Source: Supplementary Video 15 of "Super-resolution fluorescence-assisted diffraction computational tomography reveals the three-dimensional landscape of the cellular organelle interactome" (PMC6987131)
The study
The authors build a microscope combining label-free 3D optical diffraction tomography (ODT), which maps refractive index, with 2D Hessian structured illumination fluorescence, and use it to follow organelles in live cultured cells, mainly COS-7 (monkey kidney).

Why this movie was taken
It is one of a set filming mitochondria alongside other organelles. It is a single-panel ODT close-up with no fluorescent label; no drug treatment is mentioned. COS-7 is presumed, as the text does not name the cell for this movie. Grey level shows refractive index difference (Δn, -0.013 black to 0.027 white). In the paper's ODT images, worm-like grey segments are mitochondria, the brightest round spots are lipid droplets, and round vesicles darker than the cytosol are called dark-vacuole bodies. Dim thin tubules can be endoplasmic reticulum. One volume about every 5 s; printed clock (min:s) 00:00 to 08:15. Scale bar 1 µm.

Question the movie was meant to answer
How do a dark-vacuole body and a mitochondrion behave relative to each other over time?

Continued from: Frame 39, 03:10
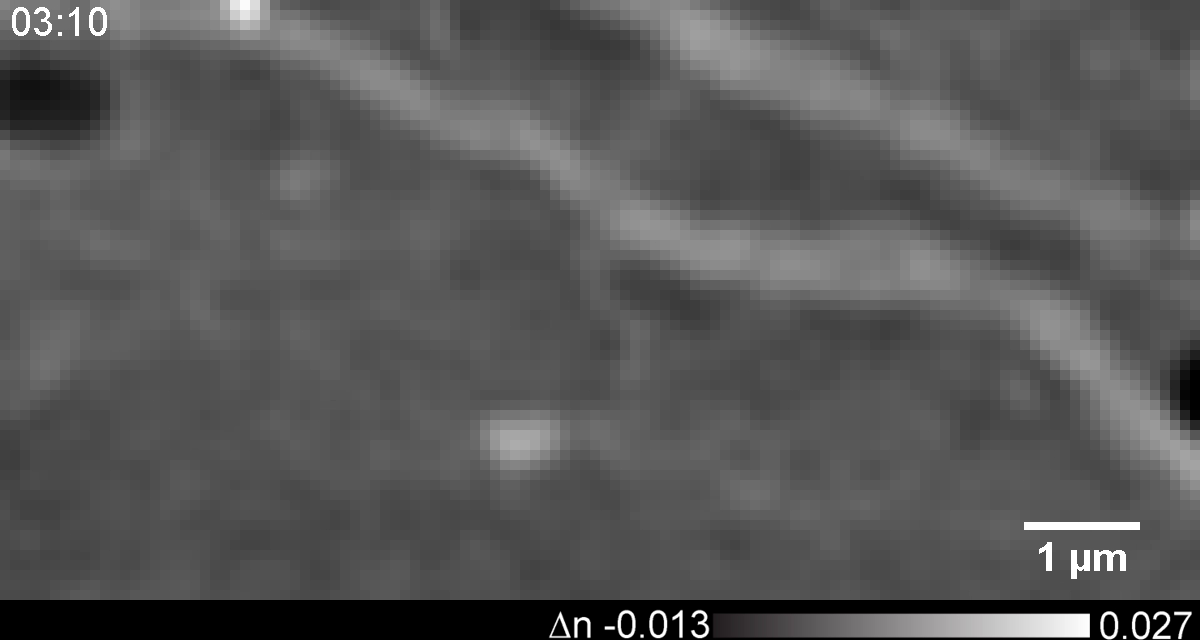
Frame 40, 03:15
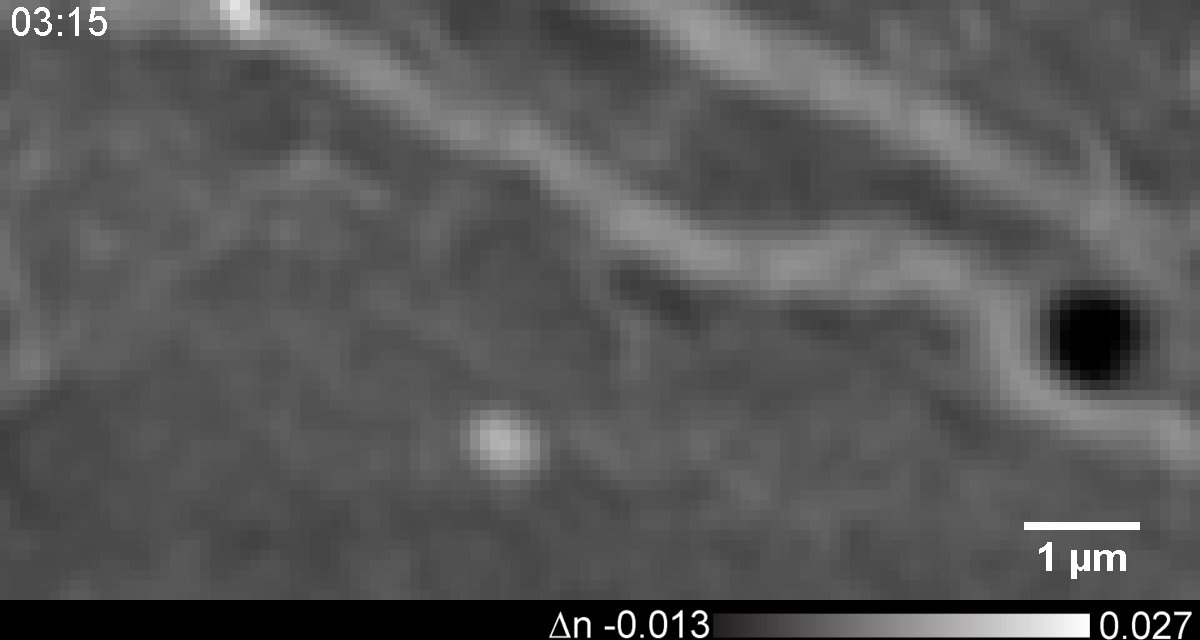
A second dark-vacuole body now seems to deform the lower mitochondrion, which the first never visibly did. This newcomer, probably the body at the far edge at 03:10, moves about 1 µm in 5 s into the space between the two mitochondria. It reaches ground the mitochondrion occupied, and the mitochondrion, nearly straight there before, now curves around it. The bent part shifts outward by roughly 0.3 to 0.5 µm, while the stretch beyond swings slightly back toward the vacuole's side.

A push by a motor-driven vacuole fits best, since the vacuole stays round and the flexible mitochondrion yields without breaking. The cupped shape could also mean membrane contact, or the mitochondrion may have bent by itself; one interval cannot decide. No gap is clearly resolved between them.

The upper mitochondrion largely holds position, with a thin strand, perhaps ER, meeting its far stretch. The first vacuole is gone, probably carried out of view by its backward run.

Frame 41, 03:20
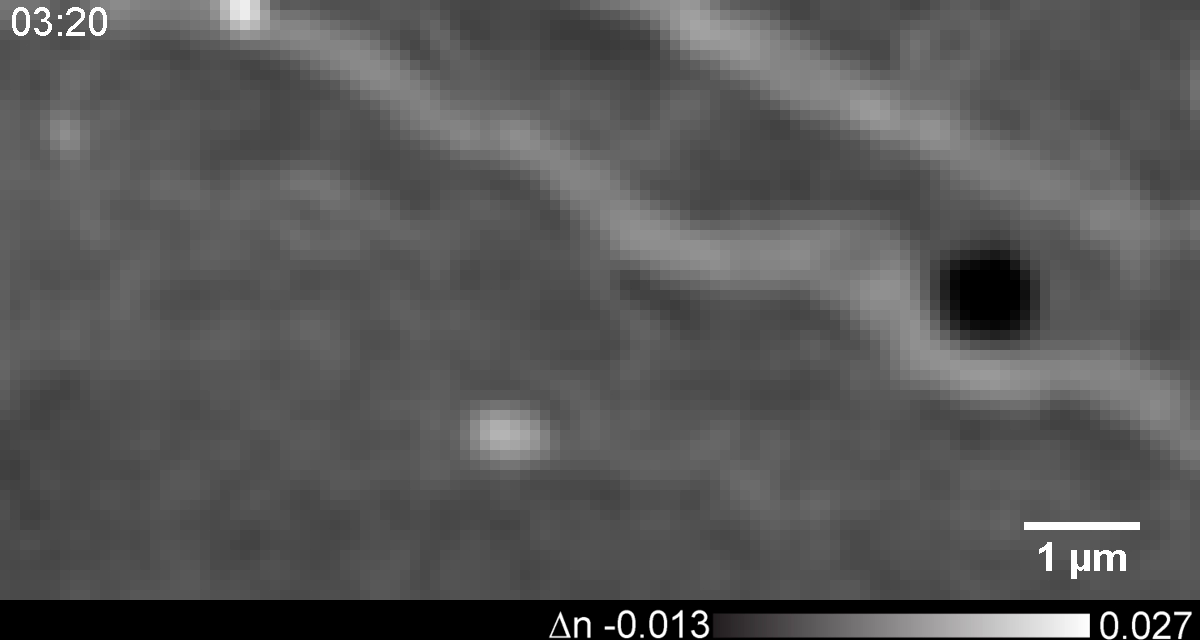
The second vacuole keeps driving along the lower mitochondrion, and the bend travels with it, which strengthens the case that the vacuole causes the deformation. It moves about 1 µm in 5 s, within the range of motor transport. The stretch now beside it is displaced outward by roughly 0.6 µm, while the part it has just passed swings back by about 0.4 µm. A bend arising independently in the mitochondrion would be unlikely to keep pace with the vacuole this way.

The vacuole stays round and the mitochondrion remains continuous, so the tubule yields sideways and partly recovers, probably through its own elasticity and its cytoskeletal attachments. Its kink farther ahead and the droplet lying on it barely move, so it is not being hauled lengthwise. Close contact is likely, but sliding contact and a mobile membrane tether would look alike.

The upper mitochondrion largely holds its course, perhaps leaving the vacuole little room on that side. The thin strand meeting it fades, by remodelling or leaving focus.

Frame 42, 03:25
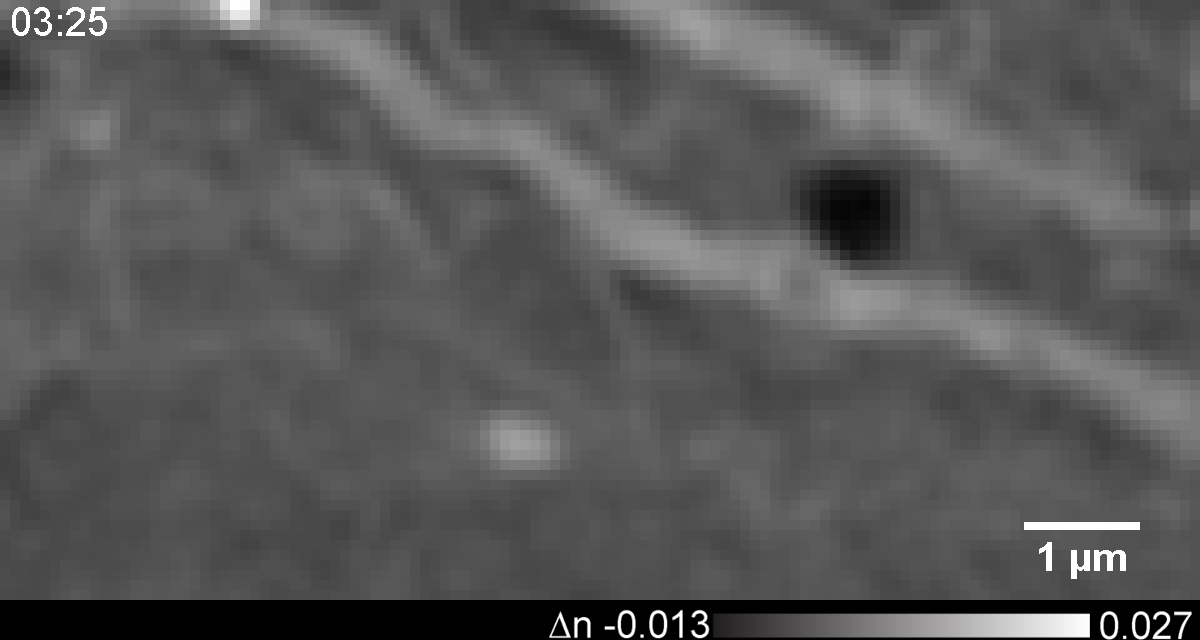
The second vacuole runs on along the gap between the two mitochondria, about 1.3 µm in 5 s, and the lower mitochondrion springs back behind it. The stretch it was cupping returns by roughly 0.4 µm and is nearly straight again. The hump that lay ahead has been flattened outward, leaving only a shallow bend under the vacuole. Recovery this prompt supports a reversible, elastic push by a motor-driven vacuole, and argues against a firm tether, which should have dragged the mitochondrion along.

The vacuole still almost touches the mitochondrion, so sliding contact remains possible. It looks slightly smaller and less dark, perhaps because it has shifted in depth, which might also ease the bend. A small paler patch appears in the mitochondrion beside its leading edge; local thinning or out-of-plane bending could explain it, and it is not evidence of division.

The upper mitochondrion barely moves despite the vacuole's nearness. A low-index patch appears at the opposite edge of view, possibly the first vacuole or another.

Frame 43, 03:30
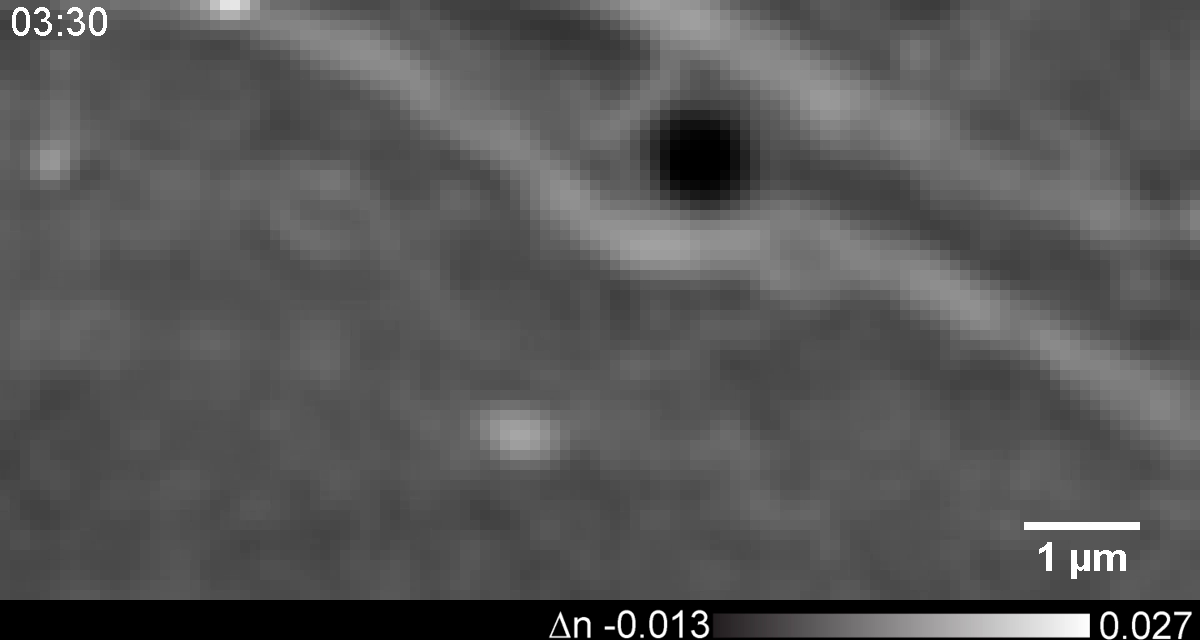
The second vacuole keeps running between the two mitochondria, covering about 1.4 µm in 5 s, and the lower mitochondrion again recovers once it has passed. The stretch that lay beneath the vacuole springs back by roughly 0.4 µm, while the part now beside it is flattened into a shallow cup with almost no resolved gap. This repeat supports a passing, elastic push. The cup barely deepens the bend already there, however, so contact force here may be small.

The pale patch, just ahead of the vacuole before, stays near the same place on the mitochondrion and now lies behind it, at an offset between two stretches. Recoil could have kinked or tilted the tubule there; local thinning is possible, but faint material still bridges it. The older kink farther ahead straightens before the vacuole arrives, perhaps because tension spreads along the tubule.

The vacuole looks round, dark and full-sized again, so its earlier shrinkage was probably a depth shift. A thin strand, probably ER, now spans from the upper mitochondrion to its leading side.

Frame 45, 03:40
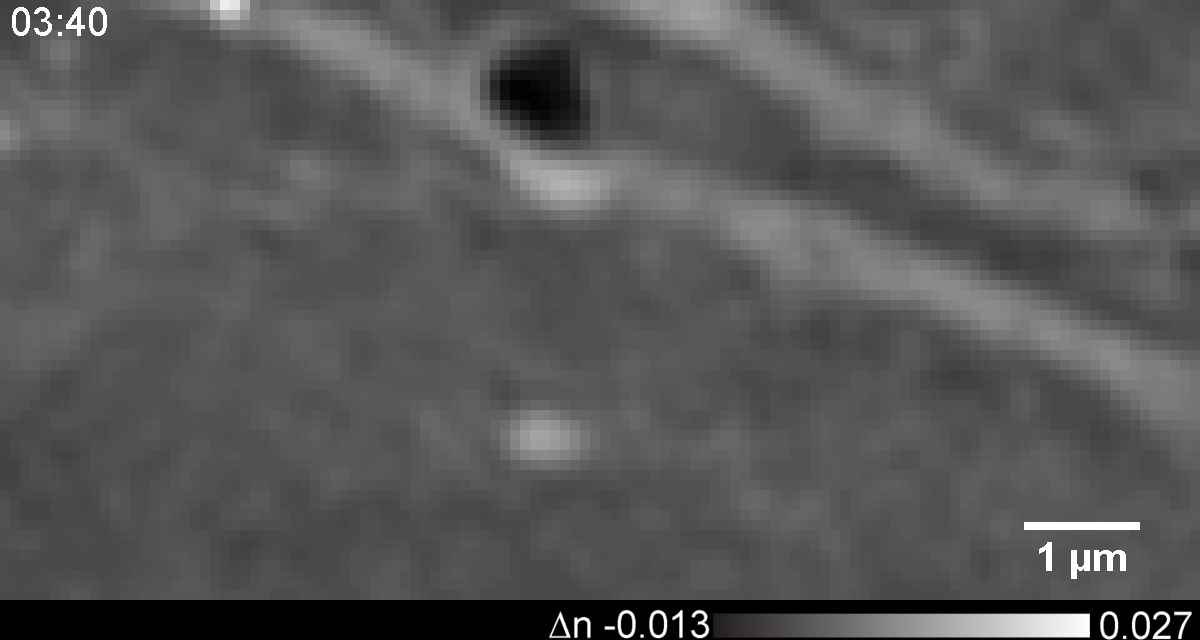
The second vacuole slows, from about 1 µm in the first 5 s to roughly 0.5 µm in the next, still pressed against the lower mitochondrion. The mitochondrion's bend travels with it, wrapping the vacuole's flank most closely at 03:35, while the stretch left behind springs back by about 0.5 µm. This again fits an elastic push by a motor-driven cargo.

By 03:40 the bend is a short, dense segment lagging behind the vacuole, and the vacuole has turned angular, with one corner toward it. The vacuole is therefore probably being resisted, either squeezed by the mitochondrion or held by a sliding membrane contact; movement during acquisition could also skew its outline.

Two pale regions can now be told apart. The patch seen at 03:30 stays near its place and is faintly ring-like at 03:40, well behind the vacuole. A separate thin, pale stretch trails just behind the dense bend and moves with it, as local stretching or tilting out of focus would produce. Material still bridges both, so neither shows division. The strand ahead of the vacuole gives way to a thin rim around its leading side, perhaps displaced ER or an optical halo.

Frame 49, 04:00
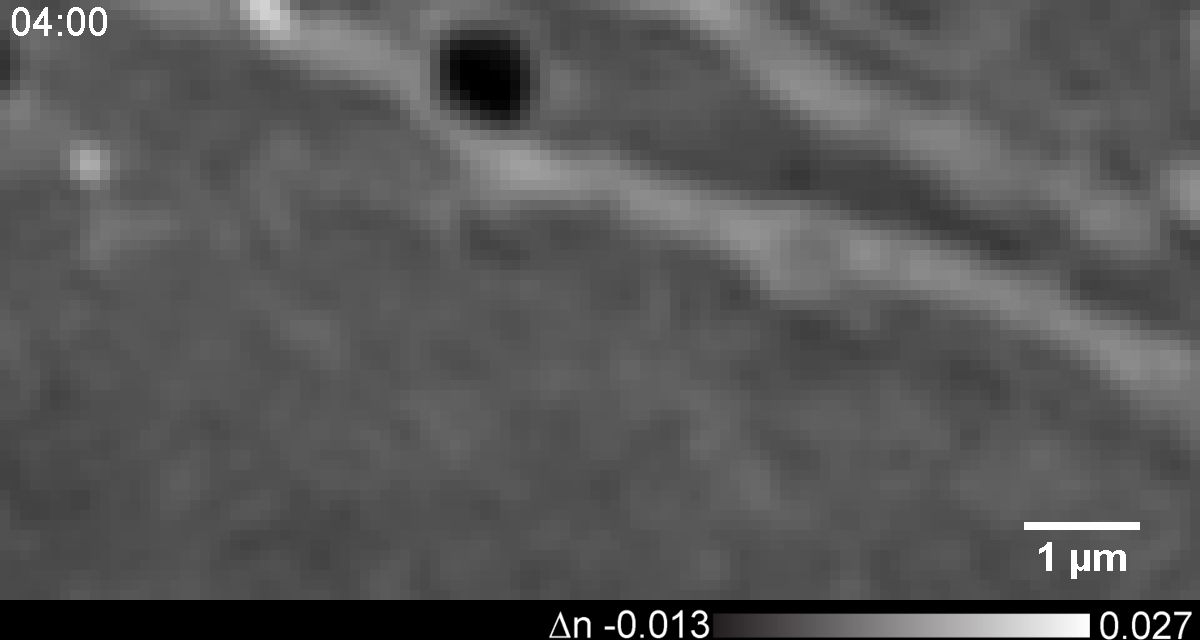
The second vacuole stalls against the lower mitochondrion, and the bend then relaxes without the vacuole leaving. It advances about 0.4 µm by 03:45, then barely moves for 15 s, with no clear gap from the mitochondrion. Its corner rounds off, so the earlier distortion was probably transient squeezing, pulling or movement during acquisition. Motors detaching, opposing motors in balance, or a contact could each hold it there.

While the vacuole stays put, the dense bend also stays put until 03:55, then becomes shallower and less dense by 04:00. The mitochondrion may be recoiling as the push weakens, or tilting back into the plane. The pale stretch beside the bend refills by 03:45, further weakening the case for division.

Farther back, the pale-centred patch that the vacuole passed at 03:25 to 03:30 persists and bulges sideways by 03:50, looking clearly ring-like at 04:00. A small membrane loop, local swelling or an adjoining vesicle could explain it. A similar ring-like patch was present at 02:20 to 02:35, before this vacuole entered, so the vacuole need not have created it; only the bulge is new.

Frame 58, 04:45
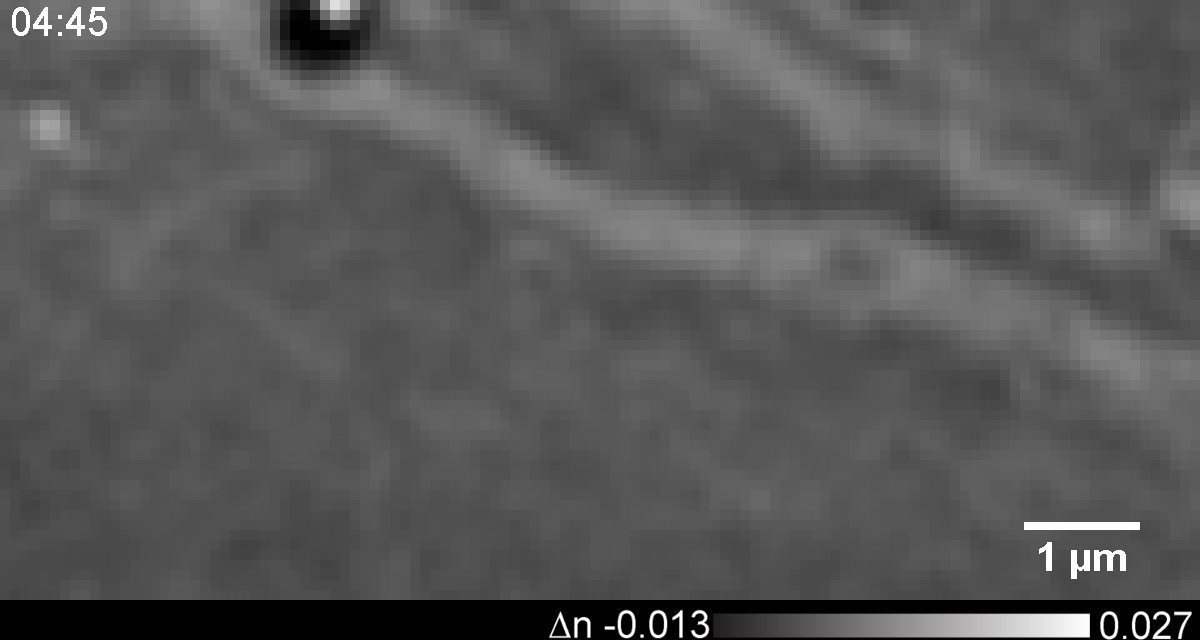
The second vacuole ends its stall and runs on along the lower mitochondrion, which bends beside it again. It jitters within about 0.3 µm until 04:30, slipping slightly back, then moves about 1.1 µm forward by 04:40 and 0.5 µm more by 04:45. Hesitation followed by a burst suggests motors re-engaging or a restraint giving way.

During the stall the mitochondrion's dense bend smooths out. When the vacuole runs, the stretch now beside it is displaced outward by roughly 0.5 µm into a cup around the vacuole, and the part left behind stays continuous. This repeats the reversible push, though sliding contact remains possible. A faint strand, perhaps ER, branches from the former bend by 04:20 and fades by 04:45.

Another low-index body moves in and out at the near edge from 04:00 to 04:40, on the outer side of the mitochondrion, and is gone by 04:45. It lies where the first vacuole left and may be that vacuole, still shuttling beyond the view.

The lipid droplet overlaps the vacuole at 04:45, but may lie at another depth. The ring-like bulge now lies within the mitochondrion's width, its paler centre persisting.

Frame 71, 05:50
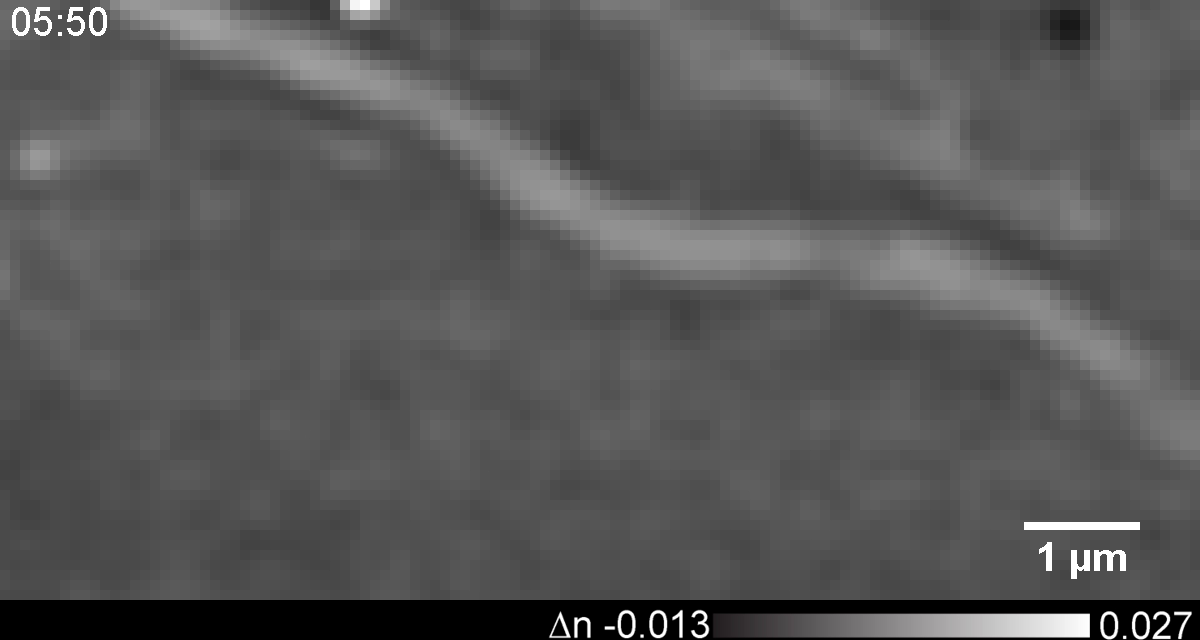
The second vacuole creeps away, and the lower mitochondrion straightens beside it once released, supporting a reversible push. After holding nearly still until 04:55, the vacuole moves about 1.1 µm along the mitochondrion by 05:30, averaging only about 0.03 µm/s, then leaves view by 05:40. Such slow progress suggests frequent motor pauses, opposing motors or drag from the bent mitochondrion. The bend stays wrapped around it until 05:20, then flattens, and the mitochondrion there settles about 0.3 µm inward, onto ground the vacuole's edge had occupied. The lipid droplet stays behind, so its overlap with the vacuole was not firm attachment.

From 05:40 to 05:50 the mitochondrion's opposite, far end swings outward by about 0.4 µm with no vacuole visible beside it, and its middle sags by about 0.1 µm. Cytoskeletal force or an organelle pressing beyond the view could do this.

The mitochondrion's ring-like region loses its paler centre by 04:55 and becomes a pale stretch at about half its neighbours' density from 05:10. Material still bridges it at 05:50; constriction or bending in depth could explain it, and division is not shown.

A smaller low-index body shows beyond the upper mitochondrion at 05:30 to 05:35, vanishes and reappears at 05:50, having left view or focus.

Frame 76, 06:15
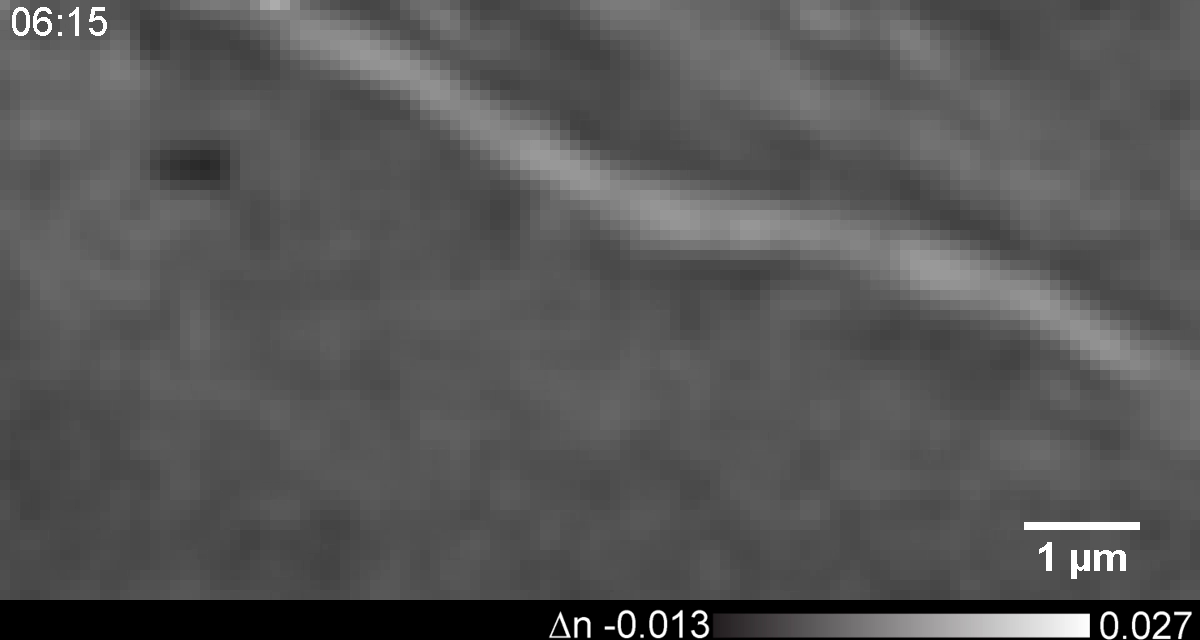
The lower mitochondrion springs back from a bend that formed after the second vacuole had left. Its far end stays swung outward until 06:00, then returns by about 0.35 µm within 5 s, and its sagging middle moves about 0.25 µm toward the upper mitochondrion between 06:00 and 06:10. Because this sag grew after 05:40, it is not simply slow recovery from that vacuole's push. Cytoskeletal force or an organelle pressing beyond the view is possible; the recoil again suggests elasticity.

At 06:10 a low-index body, elongated along the tubule, lies against the outer flank of the middle without a clear local dent. By 06:15 a similar elongated body is about 3.8 µm away toward the near end. If they are one vacuole, it moved at about 0.75 µm/s, fast enough for movement during acquisition to stretch its outline and for motor transport to carry it. Whether it is the first vacuole returning is unknown.

The pale stretch partly refills, and a sharp gap farther along at 06:05 closes within 5 s, so bending in depth fits better than division at both sites. The small low-index body beyond the upper mitochondrion moves about 0.45 µm per 5 s to the edge, reappears there at 06:10 and is gone by 06:15, without visibly displacing either mitochondrion.

